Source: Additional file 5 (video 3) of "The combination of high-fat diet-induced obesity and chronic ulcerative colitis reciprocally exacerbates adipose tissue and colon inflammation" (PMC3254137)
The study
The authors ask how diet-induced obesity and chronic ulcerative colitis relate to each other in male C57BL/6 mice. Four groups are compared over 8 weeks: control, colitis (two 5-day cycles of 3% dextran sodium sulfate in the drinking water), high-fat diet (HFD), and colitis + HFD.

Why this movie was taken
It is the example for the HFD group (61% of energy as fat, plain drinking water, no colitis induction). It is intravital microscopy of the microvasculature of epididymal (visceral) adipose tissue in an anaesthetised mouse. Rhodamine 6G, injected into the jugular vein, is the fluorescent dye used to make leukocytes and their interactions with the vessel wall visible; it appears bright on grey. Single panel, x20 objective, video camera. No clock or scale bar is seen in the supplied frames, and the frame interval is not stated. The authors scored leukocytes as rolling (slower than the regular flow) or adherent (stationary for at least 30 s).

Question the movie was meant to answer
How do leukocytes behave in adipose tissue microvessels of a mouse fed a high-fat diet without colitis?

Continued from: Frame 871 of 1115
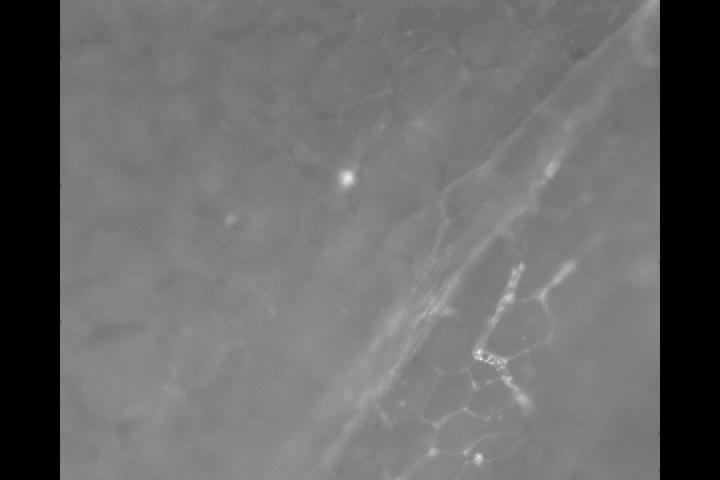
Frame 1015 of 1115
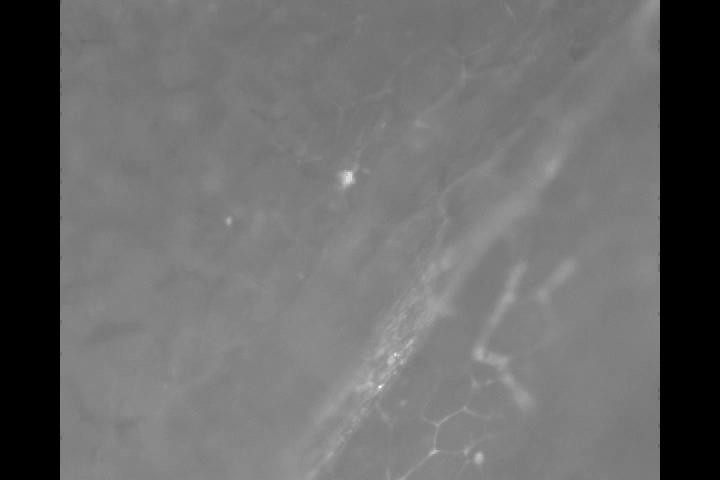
The main vessel is now visibly carrying labelled blood cells. A mesh of short bright grains fills much of its width and is rearranged in every new image, while the banded microvessel beside it holds its grains in order. The grains are probably platelets and some leukocytes travelling among dark, unlabelled red cells. They are also shorter along the vessel than the earlier streaks. Slower flow would shorten motion streaks in this way, although a deeper focus into the lumen could contribute. Several leukocyte-sized bodies show up in the stream, each at a new place and none lasting into the following distinct image, as expected of cells carried past rather than adherent ones; they appear too briefly to test for rolling.

Beside the large stationary cell, a small body moves along the narrow channel again, at roughly two thirds of the pace of the first one followed there.

The arrested leukocyte slips by almost another half diameter. Since stopping it has stayed in one small area for about 28 seconds at 30 frames per second, or 33 at 25, yet slow displacement makes it doubtful as a strictly stationary cell. The neighbour resolves into an irregular, speckled body beside fine branches, making a small cluster or perivascular macrophage more plausible than a single round leukocyte.

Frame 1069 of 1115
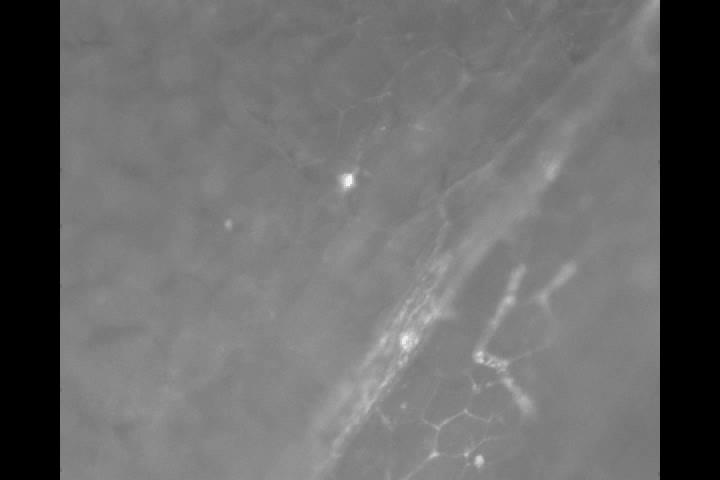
The main vessel keeps carrying a dense stream of labelled blood cells. Its grains rearrange in every new image, with bright points replacing one another at different places between the borders, while the banded microvessel beside it and a granular patch farther along the vessel border keep their order. Focus alone therefore cannot explain the change, and the fixed patch marks stained wall cells or attached platelets. No single grain can be followed from image to image, because the stream moves too far between them, so direction and speed stay open.

Larger bright bodies, probably leukocytes or small cell–platelet aggregates, appear one after another in the stream. At the end a rounded, speckled one about as large as the big stationary cell lies among the grains. The earlier ones are not found in the same place in later images, so they are probably passing; the last one cannot yet be judged.

The arrested leukocyte now holds, moving less than a tenth of its diameter, so its slow slip has nearly stopped. At 25 frames per second it has been near its stopping place for about 35 seconds, and at 30 for just under 30.

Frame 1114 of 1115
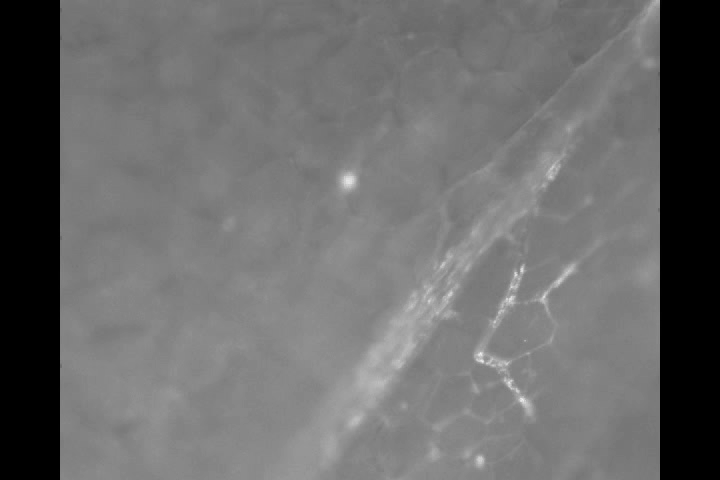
Blood keeps moving through the main vessel to the end. The large speckled body is gone from its place in the next distinct image, and other bright bodies appear elsewhere between the borders, as expected of leukocytes or small aggregates carried past; none lasts long enough to be scored as adherent, and rolling cannot be tested. The grains still rearrange with each new image. In contrast, the granular patch farther along the vessel border stays put throughout, as does the banded microvessel, so these are stained wall cells or attached platelets. The vessel therefore shows fixed wall staining and moving blood together.

The banded microvessel now joins fine branches encircling an adipocyte, with one link reaching the main vessel, supporting a shared network.

The arrested leukocyte blurs but holds. Counted from its halt, it has stayed within about two of its own diameters for about 31 seconds at 30 frames per second. An observer might score it as adherent, but its slow slip earlier means it was not strictly stationary, and lodging remains possible. Overall, leukocytes pass through this field, yet no row of them lines the vessel wall, so firm recruitment appears sparse.

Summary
Epididymal fat packs large adipocytes around a branching microvessel network. Rhodamine 6G, collected by energized mitochondria, marks leukocytes, platelets and wall cells, but leaves red cells dark. At the start a small labelled cell, probably a leukocyte, crept past adipocytes toward a larger stationary cell, at about one of its diameters every eight frames. It slowed smoothly after frame 107 and stopped near frame 183. From about frame 448 to 1015 it slipped slowly back by about one and a half diameters while the surrounding fat stayed in place, then held to the end. Beside the larger cell, tiny bodies, probably platelets, repeatedly moved along a narrow channel (frames 33–97, 153–199, 599–653, 809–955), at speeds similar to the leukocyte's first approach. The larger cell and a third cell, across the main vessel, stayed put whenever focus allowed.

The main vessel carries blood. A leukocyte-sized body probably passed at 647–653. Streaks between the borders then changed from image to image, and from about 870 a mesh of grains rearranged in every new image while the neighbouring banded microvessel kept its pattern. Larger bodies came and went in this stream to the end.

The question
The movie answers this partly. Leukocytes pass through the main vessel (frames 647, 937, 1005, 1069), but none there is seen to stay, and no row lines its wall, so firm adhesion looks sparse. One cell elsewhere moves slowly (frames 1–183) and stops. It remains near that spot for about 31 seconds at 30 frames per second, or 37 at 25, but slips slowly, so its score as adherent is doubtful. Its early pace matches that of small bodies in a neighbouring channel, so slow capillary flow explains it as well as rolling does. Two other bright cells stay fixed but may be resident. The picture changes only about once in five frames, so cells in the fast stream cannot be followed and rolling there cannot be counted. The frame timing is also unstated and focus shifts. The control clip shows a fat-lobule border with no comparable vessel in focus, so this field cannot show whether high-fat feeding raised or spared recruitment.

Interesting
1. The moving pattern in the main vessel changes from long streaks (about 17 pixels along the vessel before frame 760) to short grains (6–7 pixels after 960), with little change in width. Blood may be slowing, which would favour leukocyte contact with the wall; a change of focal depth could contribute. Confidence is moderate that blood moves, low that it slows. High-speed imaging of labelled red cells would measure the flow.

2. The small cell stops while bodies in a neighbouring channel keep moving (frames 153–199), then slips back. Its halt is local: weak adhesion, or a loose plug in a branch with little flow. It may also be a platelet clump. Confidence is low. Plasma dextran would show lumen and flow, CD45 and CD41 its identity, and ICAM-1 or integrin blockade whether adhesion holds it.

3. A banded, granular microvessel keeps its pattern throughout (frames 247, 1114). The bands may be mitochondria-rich mural cells, making it a small arteriole. I am fairly sure the stain is fixed, less sure of its source. NG2 or smooth-muscle actin, CD31 and CD41 labels would separate mural cells, endothelium and platelets.

4. The larger neighbour looks irregular and sits beside fine branches (frame 589), so it may be a perivascular macrophage. Confidence is low. F4/80 or a CX3CR1 reporter with a vessel label would test this.

